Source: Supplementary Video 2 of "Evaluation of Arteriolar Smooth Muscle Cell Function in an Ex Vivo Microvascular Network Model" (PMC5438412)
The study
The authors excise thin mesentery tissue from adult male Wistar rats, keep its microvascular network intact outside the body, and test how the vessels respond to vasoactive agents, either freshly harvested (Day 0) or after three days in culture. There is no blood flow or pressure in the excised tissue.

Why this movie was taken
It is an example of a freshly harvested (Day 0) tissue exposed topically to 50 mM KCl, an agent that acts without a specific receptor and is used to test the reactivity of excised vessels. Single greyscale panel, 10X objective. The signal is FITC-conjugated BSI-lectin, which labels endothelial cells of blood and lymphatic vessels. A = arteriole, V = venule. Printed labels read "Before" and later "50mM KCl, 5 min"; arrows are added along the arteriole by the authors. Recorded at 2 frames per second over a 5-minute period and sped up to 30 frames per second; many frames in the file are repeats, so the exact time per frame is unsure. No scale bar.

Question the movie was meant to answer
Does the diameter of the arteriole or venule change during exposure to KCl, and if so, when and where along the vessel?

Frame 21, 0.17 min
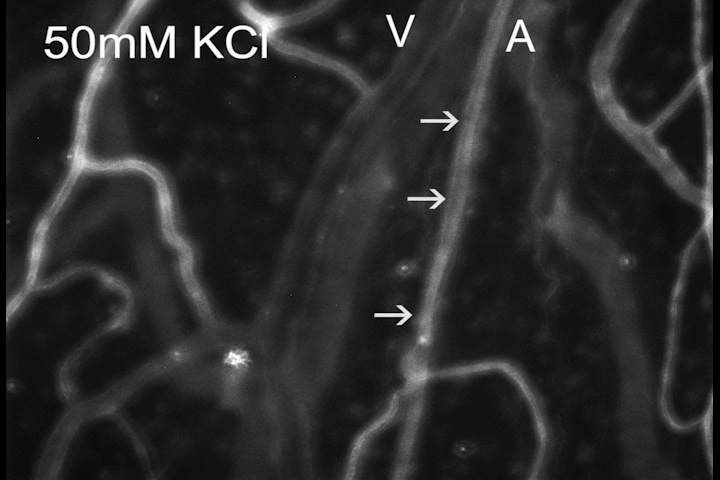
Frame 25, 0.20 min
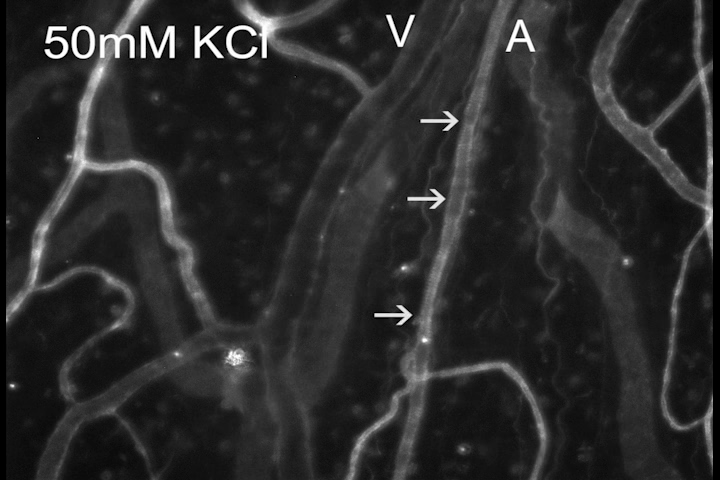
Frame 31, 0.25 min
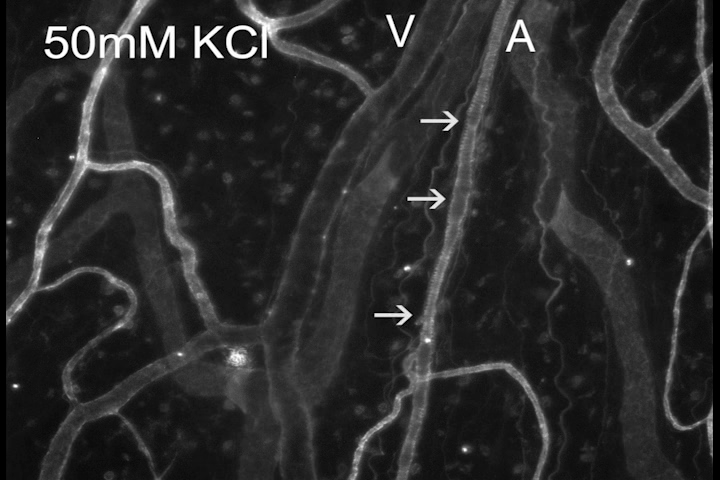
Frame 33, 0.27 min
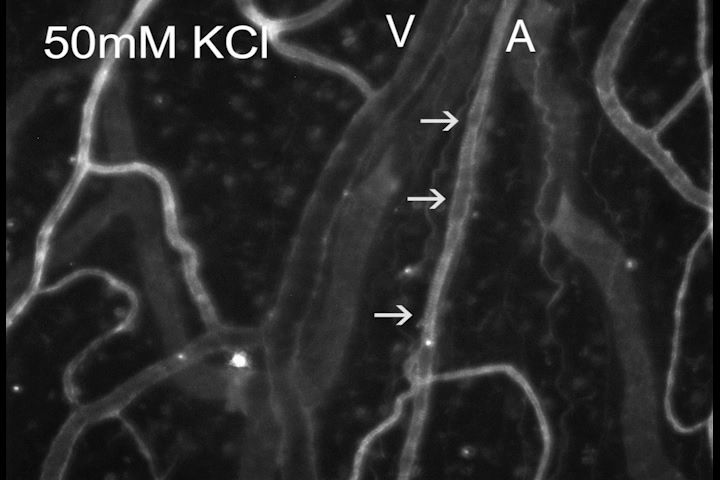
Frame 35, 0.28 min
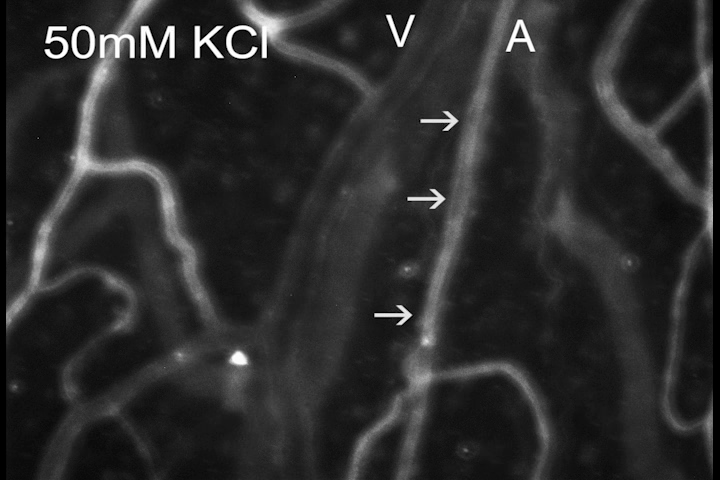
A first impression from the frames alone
Neighbouring arteriolar segments contract at very different speeds but converge on similar calibres. Frames, using widths from my notes: the stretch below the middle arrow is about a third narrower when sharp at 0.25 min and then nearly stops. The tube at the middle arrow is only about 9% narrower at 1.02 min and about 44% narrower by 4.85 min. A temporary bulge forms and later closes, although one continuous vessel shares one bath. Established: KCl acts directly on muscle, and potassium should cross thin mesentery well within a minute. Inference: muscle coverage, calcium-channel density, sensitization, wall stiffness or local covering tissue may vary over a short length. The late segment matches or exceeds the early one, so a simple lack of muscle is an unlikely cause. Local exposure in the first seconds is not excluded.

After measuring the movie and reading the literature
Neighbouring stretches of one arteriole narrow at different speeds
When one excised rat arteriole was bathed in high potassium, a short stretch narrowed almost fully within seconds while the stretch beside it stayed nearly open, then slowly closed over about four minutes to almost the same width.

An unpressurised arteriole was bathed in 50 mM KCl. If potassium depolarises all its muscle together, one would expect one clock along the tube. In this vessel there is not.

I straightened the arteriole and measured width at each position in every frame. The stretch between the middle and lowest arrows fell from 16.1 to about 10 px, with 89% of its narrowing done by frame 31. The tube at the middle arrow, 18.2 px wide, had done 8% by then and reached half only at frame 212, near two minutes, then closed to 10.4 px. A second width method agrees and raw frames show the bulge. Both stretches are sharp in the same frames and a capillary loop keeps its width.

Across 15 usable windows, half-narrowing ranges from frame 12 to 220, but only one window, the bulge, is later than frame 140. Width scatter rises from 1.6 to 3.1 px and falls to 0.9 px. Convergence is therefore real but not exact: final narrowing runs from 22 to 47%. Narrowing starts slightly before the label changes.

The only other movie, another tissue with ET-1, shows a milder version: 5 of 21 windows lag, but just one is an isolated patch; the rest lie at the lower end, where late arrival of the drug could explain them. Widths there do not converge below their starting scatter.

The cause is untested: no repeat exposure, muscle label or calcium signal exists. I favour a local difference in muscle shortening or wall mechanics because the bulge is slower than the wall on both sides, which a passing solution front would not give, and because depolarization spreads much further than this in rat mesenteric arteries. But the pre-KCl muscle-like striation did not predict the slow patch. Fluid trapped between closing neighbours remains possible, though the bulge hardly swells, and the upper half being slower than the lower keeps uneven delivery open. Similar end widths do not rule out sparse muscle, as the first reader argued, since a tube without pressure may approach a limit slowly.

The source paper states that constriction magnitude was sometimes uneven along an arteriole and suggests muscle structure. It scores only maximum narrowing, and the figures opened hold no time course. Beaded constriction is known elsewhere, for example in pial arterioles. What is left is the unequal speed and later convergence in one vessel: a new case of a known kind.

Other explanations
1) Trapped fluid, about 20%: fast neighbours close and the bulge drains slowly. For: rounded, smooth-walled bulge beside a nearly closed stretch; another slow smooth patch at the branch; half-height width rises from 21.0 to 22.0 px at frames 46-49. Against: by edge tracking it never exceeds its starting width in sharp frames 46-90 (0.99; 1.04 only in frames that include defocus). Re-widening at s 180-195 (11.75 to 13.0 px) is mostly explained by a 1-2 px axial shift of a steep taper. Not excluded.
2) Uneven arrival of agent or covering tissue, about 20%. For: addition falls in defocused frames; all six upper windows (s 65-149) are slower than all five just below (s 180-250), and in the ET-1 movie four of five late windows lie at the lower end, as uneven delivery could give; a small structure adjoins the wall above the bulge. Against: the bulge is slower than both sides, and the lag lasts minutes.
3) Focus, drift, arrow or tracking artefact for the main contrast, under 5%: two width methods and raw frames agree.
4) One uniform time course with different starting widths: rejected; narrowing at frame 50 runs from about 2% to about 40%.

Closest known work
Nearest: PMC5438412 (opened, the source): same vessels and agent, uneven magnitude and a muscle-structure guess. Left as new: unequal speed, a temporary bulge, and late convergence, in one vessel.
PMC8395146 (passages opened): mouse pial arterioles after bleeding show pearl-string, bottleneck and global constriction with doubled within-segment diameter variability; same kind of uneven narrowing, but disease, in vivo, and static.
PMC6169741 (passages opened): rat mesenteric arteries, local 60 mM KCl pulses, spread limited to under 1.5 mm; about conduction, not unequal speed in a shared bath.
PMC9481242 (passages opened): focal optogenetic constriction, kinetics differ between vessel zones, not between neighbouring stretches of one arteriole.
PMC7843926 (passages opened): human islet vessels; nothing matching found.
All other hits were read as titles and openings only. Ten searches found no open paper measuring stretch-by-stretch speed to bath KCl; the search is limited.

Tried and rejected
- Pre-KCl striation, brightness or starting width as predictor of the slow patch: striation and brightness gave nothing useful; wider windows narrowed less early (-0.35 at frame 50, -0.52 at 120), but this does not separate cause from location.
- Fluid displacement read from re-widening below the bulge: reduced to axial shift plus tracker error on a side fibre.
- First half-maximum tracker failed before KCl and was replaced by path-based edges.
- One capillary control line was badly placed and gave meaningless widths; the side branch also scatters (6.0-7.75 px) and drifts down, so the loop is the cleanest control.
- First-crossing half-times in defocused frames were replaced by sustained ones.

